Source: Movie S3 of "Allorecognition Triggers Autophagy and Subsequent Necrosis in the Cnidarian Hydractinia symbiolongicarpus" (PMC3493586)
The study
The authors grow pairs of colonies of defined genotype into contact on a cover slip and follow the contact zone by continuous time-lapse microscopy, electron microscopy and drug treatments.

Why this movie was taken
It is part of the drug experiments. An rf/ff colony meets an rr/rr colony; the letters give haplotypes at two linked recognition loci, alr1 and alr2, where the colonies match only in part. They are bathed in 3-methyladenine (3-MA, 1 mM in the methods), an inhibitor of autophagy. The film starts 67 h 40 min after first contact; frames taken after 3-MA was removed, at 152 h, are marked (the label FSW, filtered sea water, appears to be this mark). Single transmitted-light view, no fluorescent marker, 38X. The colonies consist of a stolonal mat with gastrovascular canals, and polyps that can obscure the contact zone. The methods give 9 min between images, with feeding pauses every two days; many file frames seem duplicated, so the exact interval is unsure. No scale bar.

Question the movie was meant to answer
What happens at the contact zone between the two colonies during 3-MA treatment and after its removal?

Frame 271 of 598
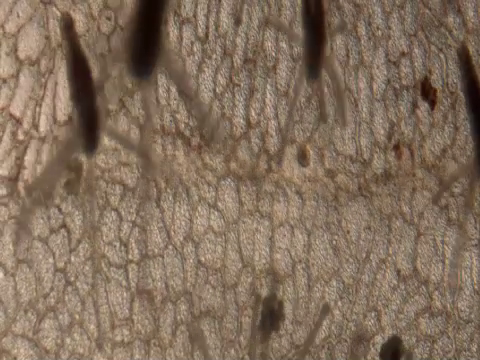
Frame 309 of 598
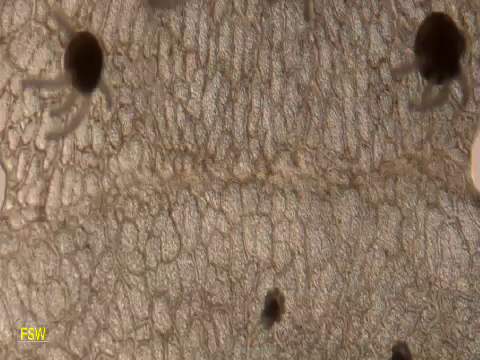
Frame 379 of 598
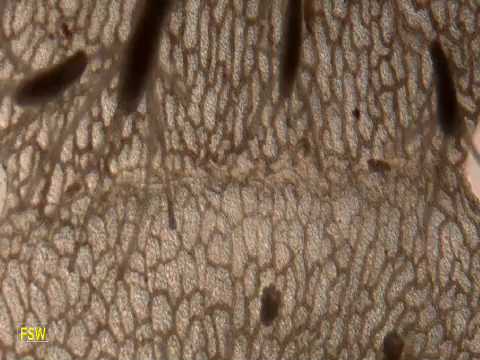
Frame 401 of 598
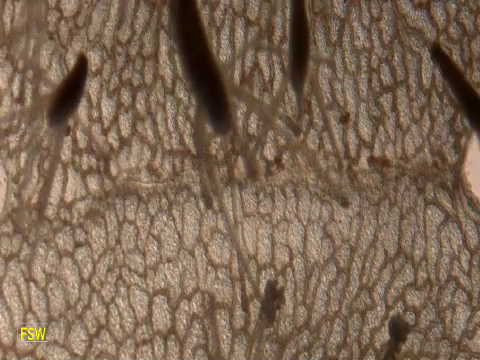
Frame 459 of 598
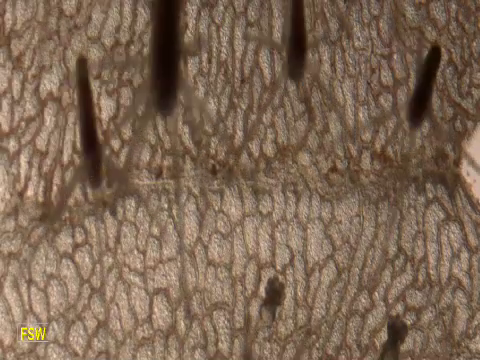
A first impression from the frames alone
A natural food tracer shows separate gut systems before the sharp border exists. Seen: canals darken and widen in both mats (341-379) but not on the strip. The notes record the upper canals peaking and emptying while the lower ones stay full. The first bright line appears only near 366-374. Established: hydroid polyps pump food-laden fluid through canals. Inference: hydraulic isolation precedes the visible border, so mats that look continuous may already be physiologically separate. Both colonies were probably fed, so different meal sizes could also explain the difference in timing.

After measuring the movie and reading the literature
Most of seam stays pale after a meal
In one film of two touching hydroid colonies, gut canals on both sides filled at about the same time after a meal and most of the seam stayed pale, but at one end a filled-looking canal path ran across it until the border formed there, so separate gut systems are not shown.

Three things cannot be tested here: whether fluid moved through any canal, whether the lower colony was fed, and whether the seam was already closed under 3-MA, when canals were empty. This is one meal in one film.

Hydroid polyps pump digested prey through a canal net, so a meal can act as a tracer. The first reader proposed that the meal after 3-MA removal revealed separate gut systems before a border was visible.

The filling is real. The only stage displacement is at frame 309, with swollen upper polyps. Canals stay empty for about 15 frames, then darken in both mats, half-rise at 330-337 above and 328-331 below. The upper mat fades sooner, but both decline.

The pale strip is real in most places. I compared the darkest continuous path across the later border with the path inside the lower mat, in six sectors and five short windows. Three sectors never reached 80% of the lower-mat value and the right end did so once. The left end did in 5 of 5, and this survived moving the border 8 px either way. One sector, x 180-260, scored 4 of 5 but I discard it: it reads just as dark after separation, so texture or debris mimics a crossing. Against me too, border pixels darken even in middle sectors, though not as joined paths.

At the left end, the path reads 0.27 at frames 490-515 and 0.14 at 530-560, when the line arrives; direct views show a dark trunk entering the junction. The whole field is emptying by then, so this fall does not by itself date closure.

Thus 'separate gut systems' is not supported: one of six sectors looks open, and simultaneous filling gives no one-sided source to test a block. Isolation of the pale sectors remains possible. Even one uninterrupted colony keeps most label on the fed side and fades toward its edge (PMC4567339), and fine lumens may be unresolved. Content colour did not separate the mats.

The source paper reports transport through the fused zone, local remodelling just before the split, and stalling where canals ran across. The late left-end split is ordinary under that account. Its opened figures show no 3-MA seam. What is left as new is a description: after a meal, four of six sectors carry no filled path and one does. The left contact is younger, since a gap is visible early, but one end cannot show that age matters. Movie S1 gives no clean control. A tracer fed to one colony, during and after 3-MA, would decide it.

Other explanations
A. Whole-seam isolation before any visible line (first reader). For: 4 of 6 sectors pale. Against: filled-looking path in 1 of 6 sectors, 5 of 5 windows; simultaneous filling gives no one-sided source; colour of contents does not distinguish mats. Not excluded, since a dark path is not flow. About 15%.
B. Local isolation of the pale sectors before their line. For: crossing near the empty floor at 338-362, before the first line near 366-374. Against: same sectors were already irregular under 3-MA, border pixels do darken, and narrow lumens may be unresolved. About 35%; can coexist with the best explanation.
C. Unequal meals or digestion explain the different decay. About 70% for decay; does not explain the pale seam.
D. Normal fading of nutrient toward the periphery. For: reported for Hydractinia, and most label stays on the fed side in one uninterrupted Podocoryna colony (PMC4567339); lower mat weakest near the seam. Against: upper mat is dark right up to the seam. Partial cause, about 40%.
E. Focus, exposure or splice. Against: canals stay empty for about 15 frames after the jump. Under 5%.
F. 3-MA removal rather than feeding caused filling. Both happen at frame 309; swollen polyps favour feeding. About 15%, not separable here.

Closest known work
Nearest: PMC3493586 (source, opened): same film and same account of local, late canal remodelling; it does not measure filling. PMC4567339 (opened at passages): food tracer in Podocoryna and Hydractinia canals after feeding, fading toward the periphery; single colonies, no seam between genotypes. Left as new: only the description that 4 of 6 seam sectors show no filled path after a meal while 1 of 6 does. PMC3276163 (opened at passages): genetics of transitory fusion, no canal data found. PMC7098123 (tried, no matching passage). PMC4659590, PMC6004106, PMC6121865: seen in search results only.

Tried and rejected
Colour of contents as a natural label: ratios about 1.3-1.7 on both sides, uninformative. Row-averaged contrast: border is curved, replaced by distance from the traced border. Crossing path at x 180-260 and the right end: rejected because late, separated frames also read 0.25-0.29 and 0.26. Duplicate frames: none below difference 1. Movie S1 as positive control: camera jump. Seam under 3-MA: empty canals, no power. Line signature is not detected at x 180-340, so line timing there is unknown. Searches for isolation before a visible border: no match.

